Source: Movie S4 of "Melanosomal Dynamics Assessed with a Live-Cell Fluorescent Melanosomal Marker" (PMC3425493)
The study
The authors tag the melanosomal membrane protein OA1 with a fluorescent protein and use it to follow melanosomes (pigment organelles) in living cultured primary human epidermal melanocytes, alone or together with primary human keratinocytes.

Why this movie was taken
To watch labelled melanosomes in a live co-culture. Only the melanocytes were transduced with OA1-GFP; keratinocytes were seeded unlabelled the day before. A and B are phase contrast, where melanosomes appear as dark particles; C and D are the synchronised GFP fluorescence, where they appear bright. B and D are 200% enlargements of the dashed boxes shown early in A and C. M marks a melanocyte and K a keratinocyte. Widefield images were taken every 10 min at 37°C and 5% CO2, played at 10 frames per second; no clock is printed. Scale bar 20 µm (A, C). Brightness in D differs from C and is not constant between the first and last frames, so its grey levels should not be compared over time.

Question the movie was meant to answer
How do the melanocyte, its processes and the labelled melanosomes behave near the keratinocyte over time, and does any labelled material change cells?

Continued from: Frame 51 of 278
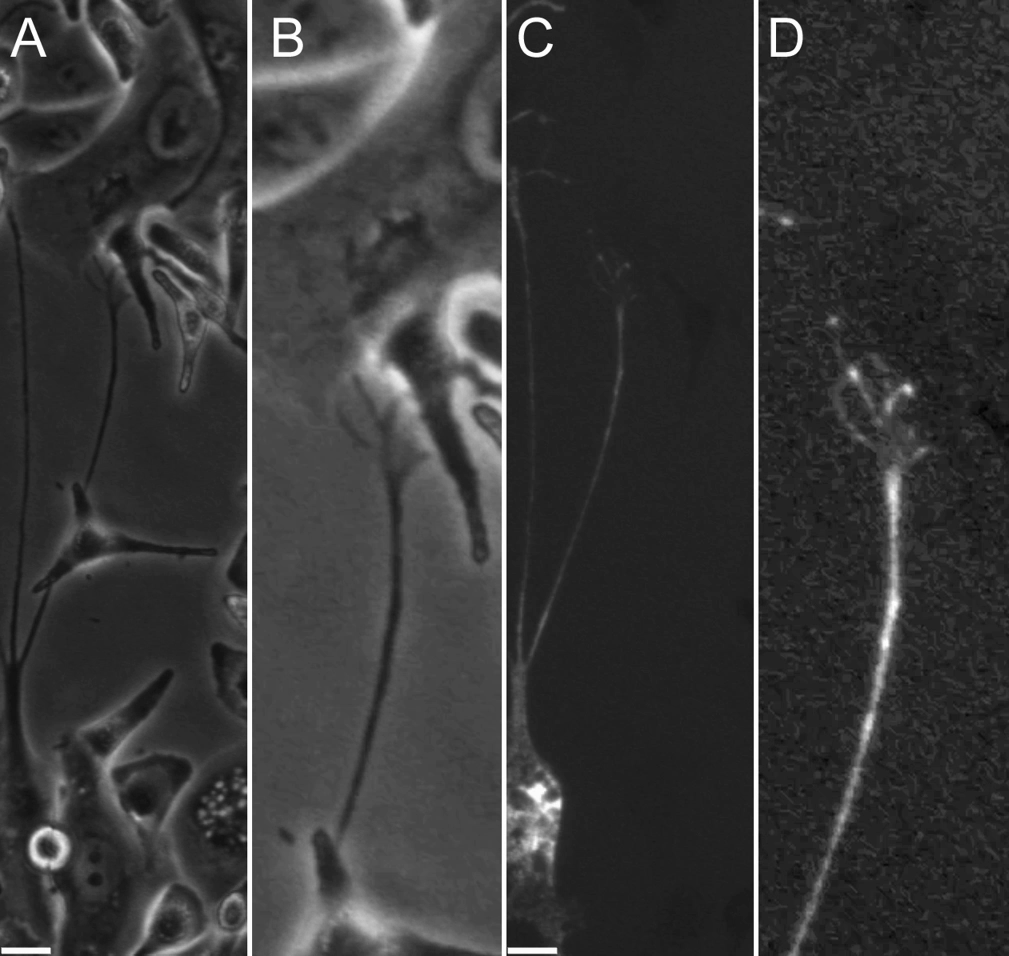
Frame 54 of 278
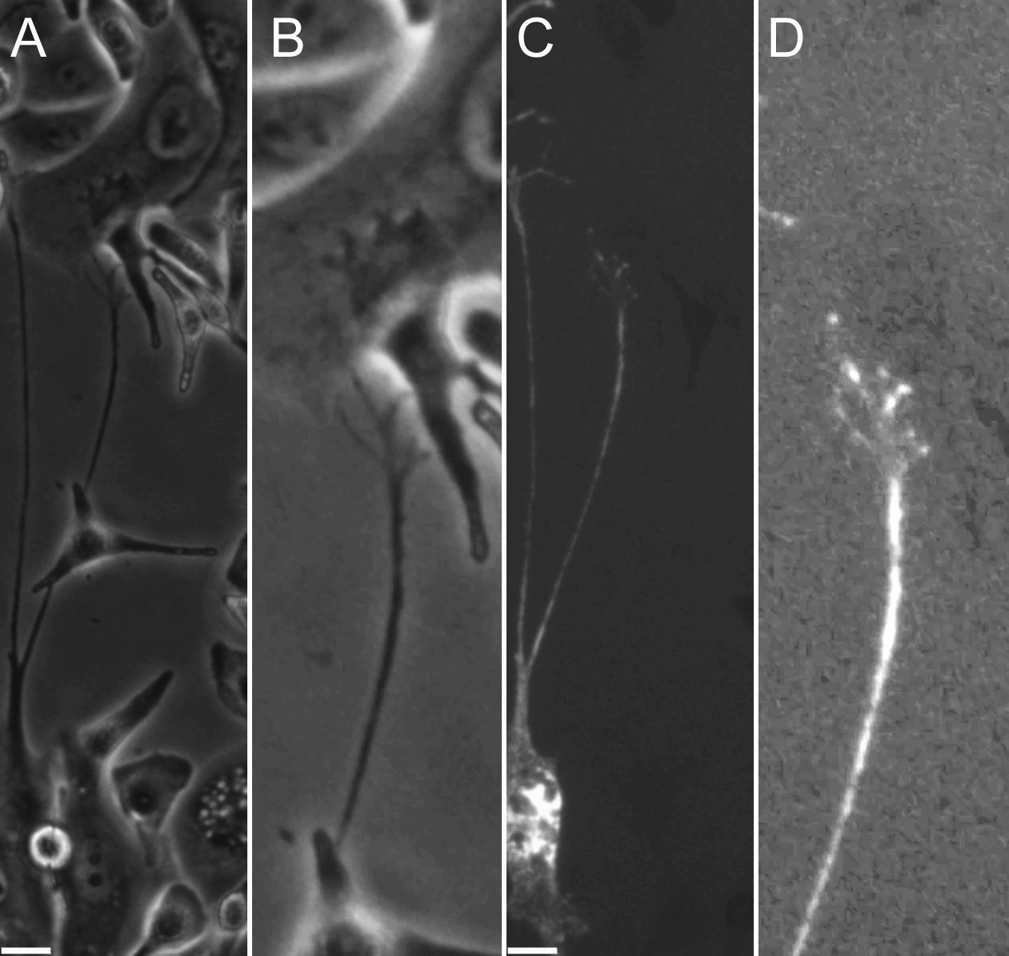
The melanocyte now keeps the claw's main arms in place on K while its labelled contents rearrange. Over these 30 minutes, the short arm facing the neighbouring dark process changes from a smooth, hooked segment into several OA1-GFP spots, and the small spur at the neck also becomes beaded. Melanosomes probably bunch into clusters, or the thin arms swell locally; the brighter fluorescence display may also reveal spots that were already there. The shaft holds its course, although its label redistributes into different patches, consistent with melanosome traffic.

The outermost spot persists but stops advancing, as expected of a filopodium tip that has found a hold. Its faint trail is harder to see, but the raised background could hide a thin link, so this does not show release. K's ragged phase-dark patch persists without matching OA1-GFP, which still gives no support for labelled pigment uptake.

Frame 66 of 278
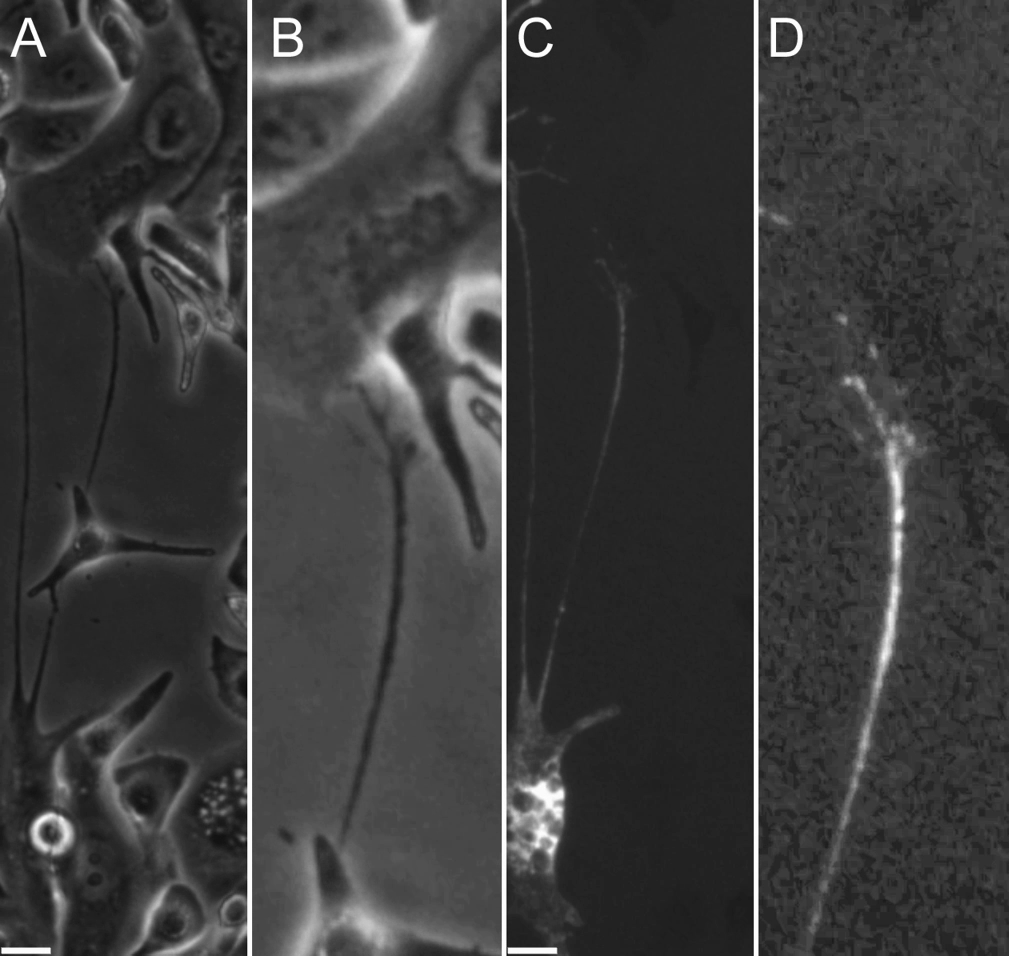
The melanocyte begins to lose the middle of its dendrite to K while reopening its body on that side. Near the three-armed cell the OA1-GFP in the shaft falls to about a third over these two hours, far more than in the other long dendrite, so it is not just a dimmer display. Label on the body side of that crossing draws back, leaving one spot at the crossing, and the three-armed cell's arm is drawn out as a small spur along the dendrite. The two cells probably adhere there under tension.

The stalk broadens and the dendrite branch point falls back about 17 µm, so that narrowing was reversible. From 20 to 40 minutes in, the shoulder ruffles and sends out a second labelled side process, now about 25 µm long. The earlier one collapsed, so only persistence would show stabilisation.

On K, the arm facing the dark neighbouring process first reads as a continuous branch, so its beads were probably linked, then shrinks away. The outer arm holds with a hooked tip, and the outermost spot stays in nearly the same place with its attachment unresolved. K's dark patch spreads and loses contrast, favouring a fold or thickening over pigment uptake.

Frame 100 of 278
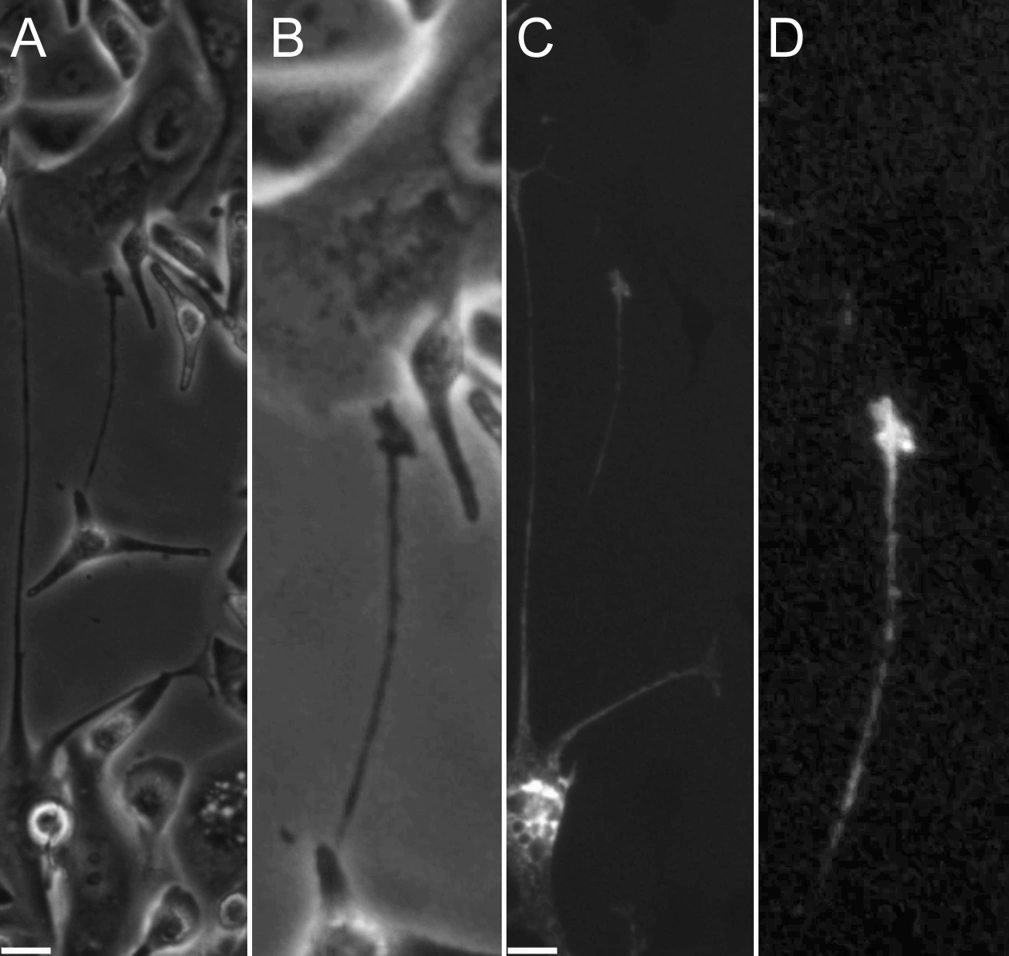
The melanocyte loses its hold on the dendrite reaching K, and some label stays behind over K. The shaft near the three-armed cell thins and pulls apart. About an hour in, the spur on that cell's arm lets go and the labelled spot springs back to the body within 20 minutes, as if tension had been released. Thin threads linger on the body side for about two hours and on the far side for nearly four. About 90 µm remains stretched between that cell and K, apparently cut off.

On K, the outermost spot stays put as the claw withdraws. After about 2.5 hours the labelled tip of another arm also separates. It coincides with a phase-dark granule and moves about 8 µm farther in over K during the next three hours, away from the claw, which draws into a dense club mostly within one hour. At the end this material lies about 20 µm inside K's margin with no labelled link to the club. This is the best candidate for transfer so far, although widefield imaging cannot tell uptake from a packet on K's surface or an invisible fibre.

Meanwhile, the second side process extends to about 70 µm at 10 to 12 µm/h, then slows and forks beside neighbouring cells. Unlike the first, it has stabilised.

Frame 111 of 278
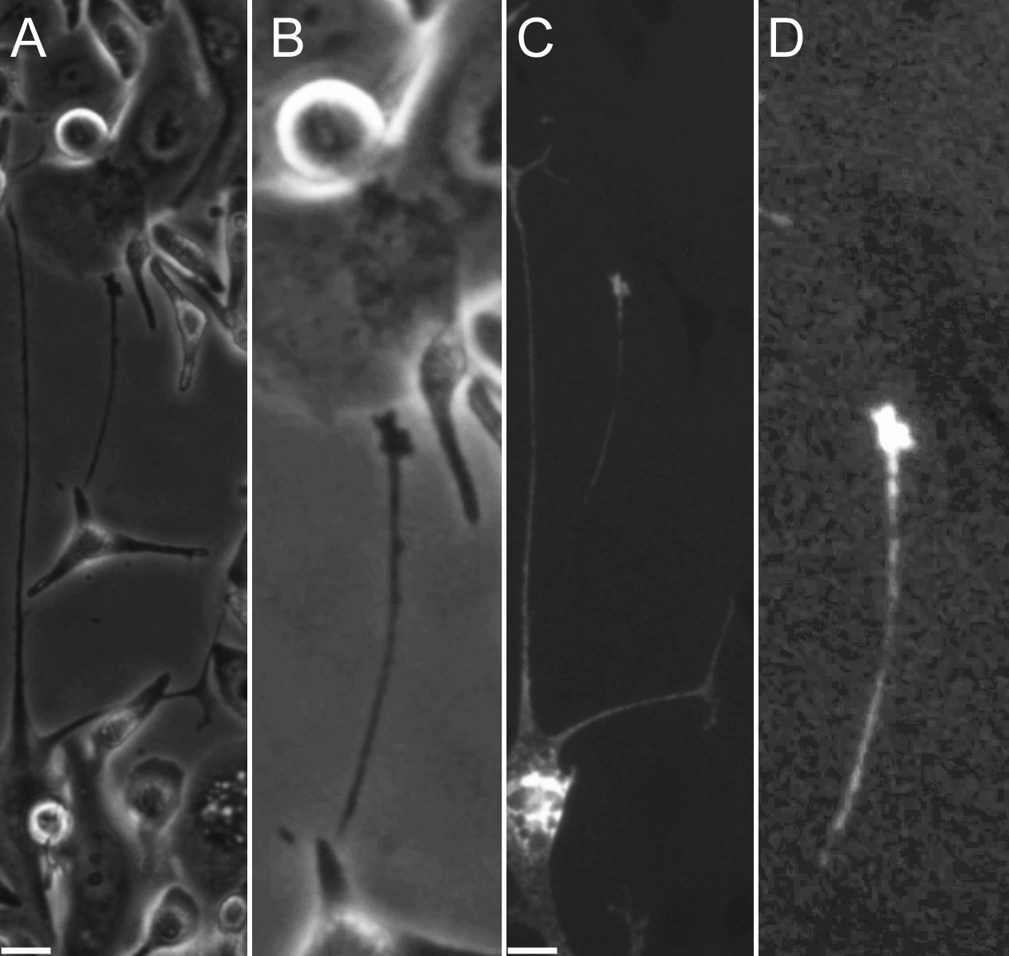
The melanocyte invests in its replacement dendrite while the stranded piece survives on K. The dendrite's fork sends one arm forward from about 13 to nearly 40 µm, at a fairly steady 14 µm/h over these 110 minutes, as the shaft arches and the branch point shifts about 10 µm. Actin probably drives this advance, with OA1-GFP carried or spreading into the arm. In the body, label fills more of the shoulder at the dendrite bases, consistent with cytoplasm and melanosomes moving forward.

The stranded piece's free end briefly draws back from the three-armed cell and thickens, then thins and reaches toward it again. This supports severance and suggests the fragment still has a working cytoskeleton, though elastic recoil could contribute. Its club stays compact at K's edge. About 20 µm ahead of it, dim OA1-GFP spots stay nearly still over K for most of the interval, then sink toward the noise as one begins to shift. Their persistence without a visible link keeps transfer possible, but not proven.

A cell bordering K rounds into a phase-bright sphere, probably entering mitosis; division is not yet visible.

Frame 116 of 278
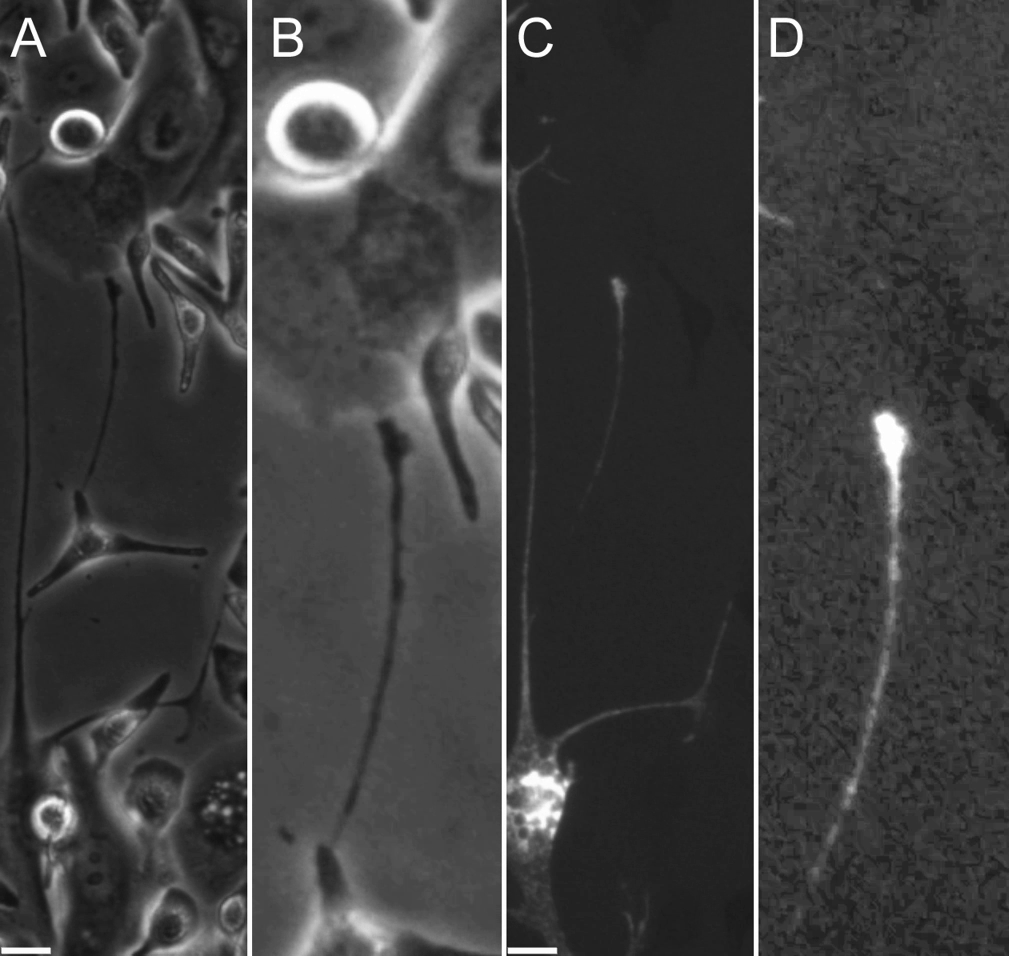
The stranded dendrite piece is still contracting at its tip, several hours after it pulled apart from the body. Over these 50 minutes the club at K's edge draws in most of its side lobes and becomes a tapered knob with one small lobe left, in both phase contrast and OA1-GFP. Surviving actomyosin probably pulls the lobes inward, though lost adhesion and membrane tension could do the same. Label still runs continuously from the knob into the shaft.

One dim labelled spot now lies deeper over K, several micrometres beyond where the inner remnant was, and stays near that place for at least 30 minutes. It is probably that remnant displaced, so the candidate for transfer survives, although its depth in K is unknown. K's dark patch gains a sharper outline but has no general label.

The melanocyte pauses its replacement dendrite's advance. The forward arm roughly holds its length, while the branch point shifts back about 4 µm and the rear arm bends toward the body, so the fork is probably still testing its attachments.

The rounded cell beside K stays spherical, then looks slightly oval at the end. This could be early mitotic elongation, but no furrow or second cell is visible.

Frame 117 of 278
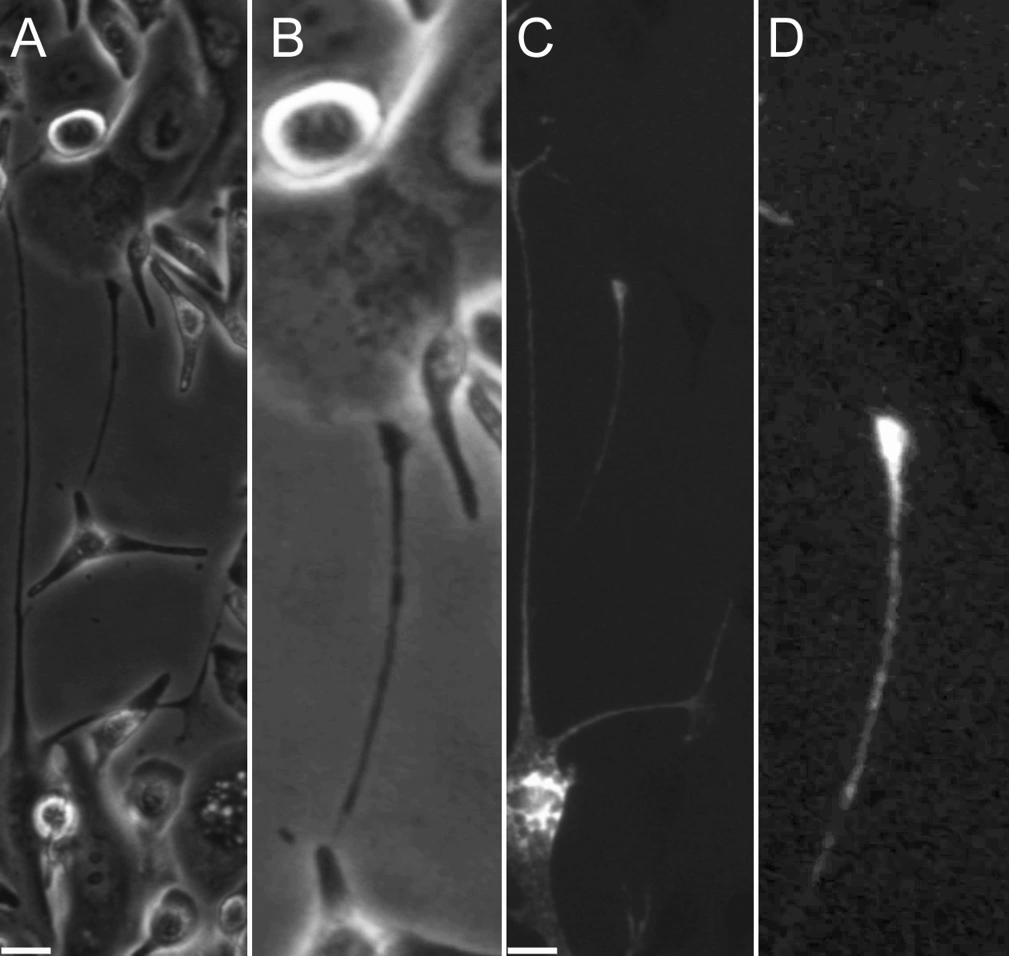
The severed dendrite tip finishes rounding off its irregular outline. In 10 minutes the last side lobe merges into the club, leaving a smooth wedge with its broad end at K's margin, in both phase contrast and OA1-GFP. The front moves back only about 1 µm, so it is probably still anchored there while cortical tension or surviving actomyosin smooths its sides. Label still tapers continuously into the shaft. The dim spot deeper over K is barely above the noise but in the same place, so it has not yet been lost. The fainter free end may reflect the dimmer display.

K's dark patch keeps its border, only slightly less crisp in a slightly softer image, so nothing new is learned about what it is.

The rounded cell beside K becomes clearly oval, and its dark interior widens along the same axis. This strengthens mitosis, perhaps anaphase elongation, but no furrow is visible. The melanocyte's replacement dendrite essentially holds its shape.

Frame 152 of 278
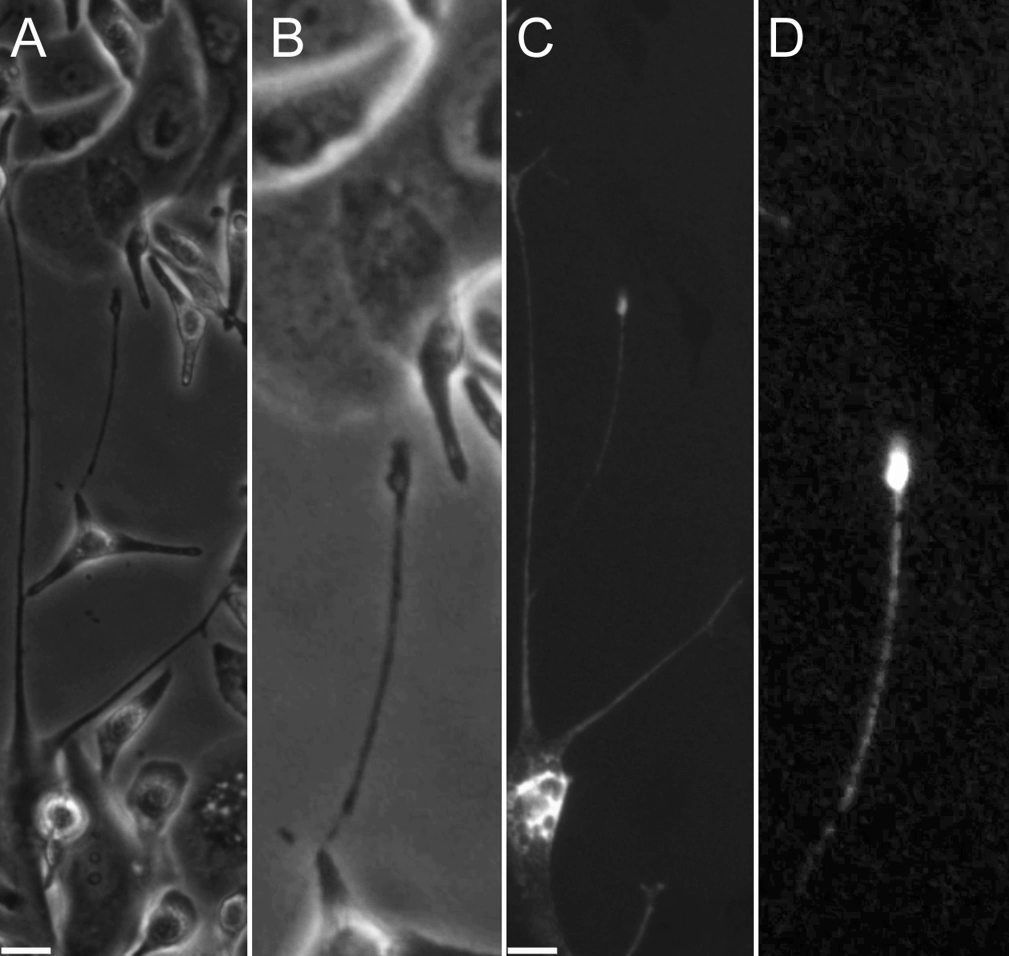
The stranded dendrite piece now loses its hold on K. Over nearly six hours its broad wedge, which narrows mostly in the first hour or two, becomes a compact oval knob, and its front retreats about 5 to 6 µm, opening a small gap from K's margin. Adhesions there have probably let go, allowing membrane tension or surviving actomyosin to round the tip. OA1-GFP stays concentrated in the knob. The dim spot deeper over K stays traceable for roughly the first hour, then falls to the noise, so label left there may have faded, moved out of focus or been lost.

The melanocyte pulls its replacement dendrite taut. As the rear fork arm shrinks to a slight spur, the arched shaft straightens while total length stays near 100 µm and the tip advances about 10 µm, suggesting a firm distal hold. Late on, a small labelled spur appears on its other long dendrite where an arm of the three-armed cell touches it.

K's dark patch keeps a sharp border for hours, so an overlapping thin cell now fits better than a quickly shifting fold; it still lacks general label. The rounded neighbour reflattens, consistent with mitosis, but two daughters cannot be clearly distinguished.

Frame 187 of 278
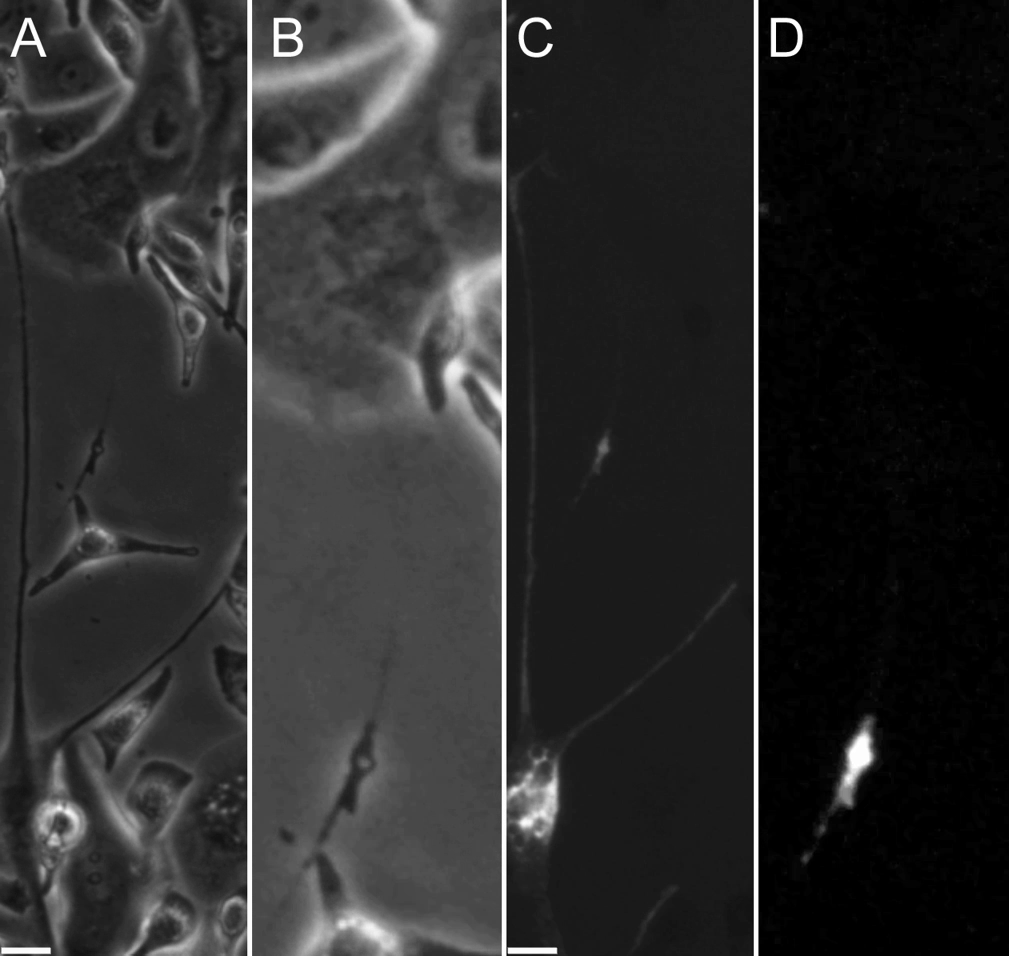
The stranded dendrite piece abandons its position beside K and contracts toward its remaining anchor by the three-armed cell. Its knob holds almost still for about three hours, then withdraws about 35 µm within the next hour, including roughly 15 µm in a single 10-minute step, and another 24 µm or so over the last two. This fast start suggests that a last adhesion or invisible tether gave way, releasing stored tension; surviving actomyosin probably drove the slower phase. Recoil away from K, without any reconnection to the melanocyte, supports severance.

The knob first becomes a phase-bright ball, then an angular swelling with short side spurs. It moves on while a thin tail remains near its earlier position, more like a retraction fibre than regrowth. The bulk of the fragment's OA1-GFP travels with the swelling. No labelled spot is detectable in K now, but the enlargement has become too dark to exclude dim material.

K's patch blurs into a granular area, still without general label. The melanocyte's replacement dendrite keeps its length and loses its small spur, consistent with a stabilised process.

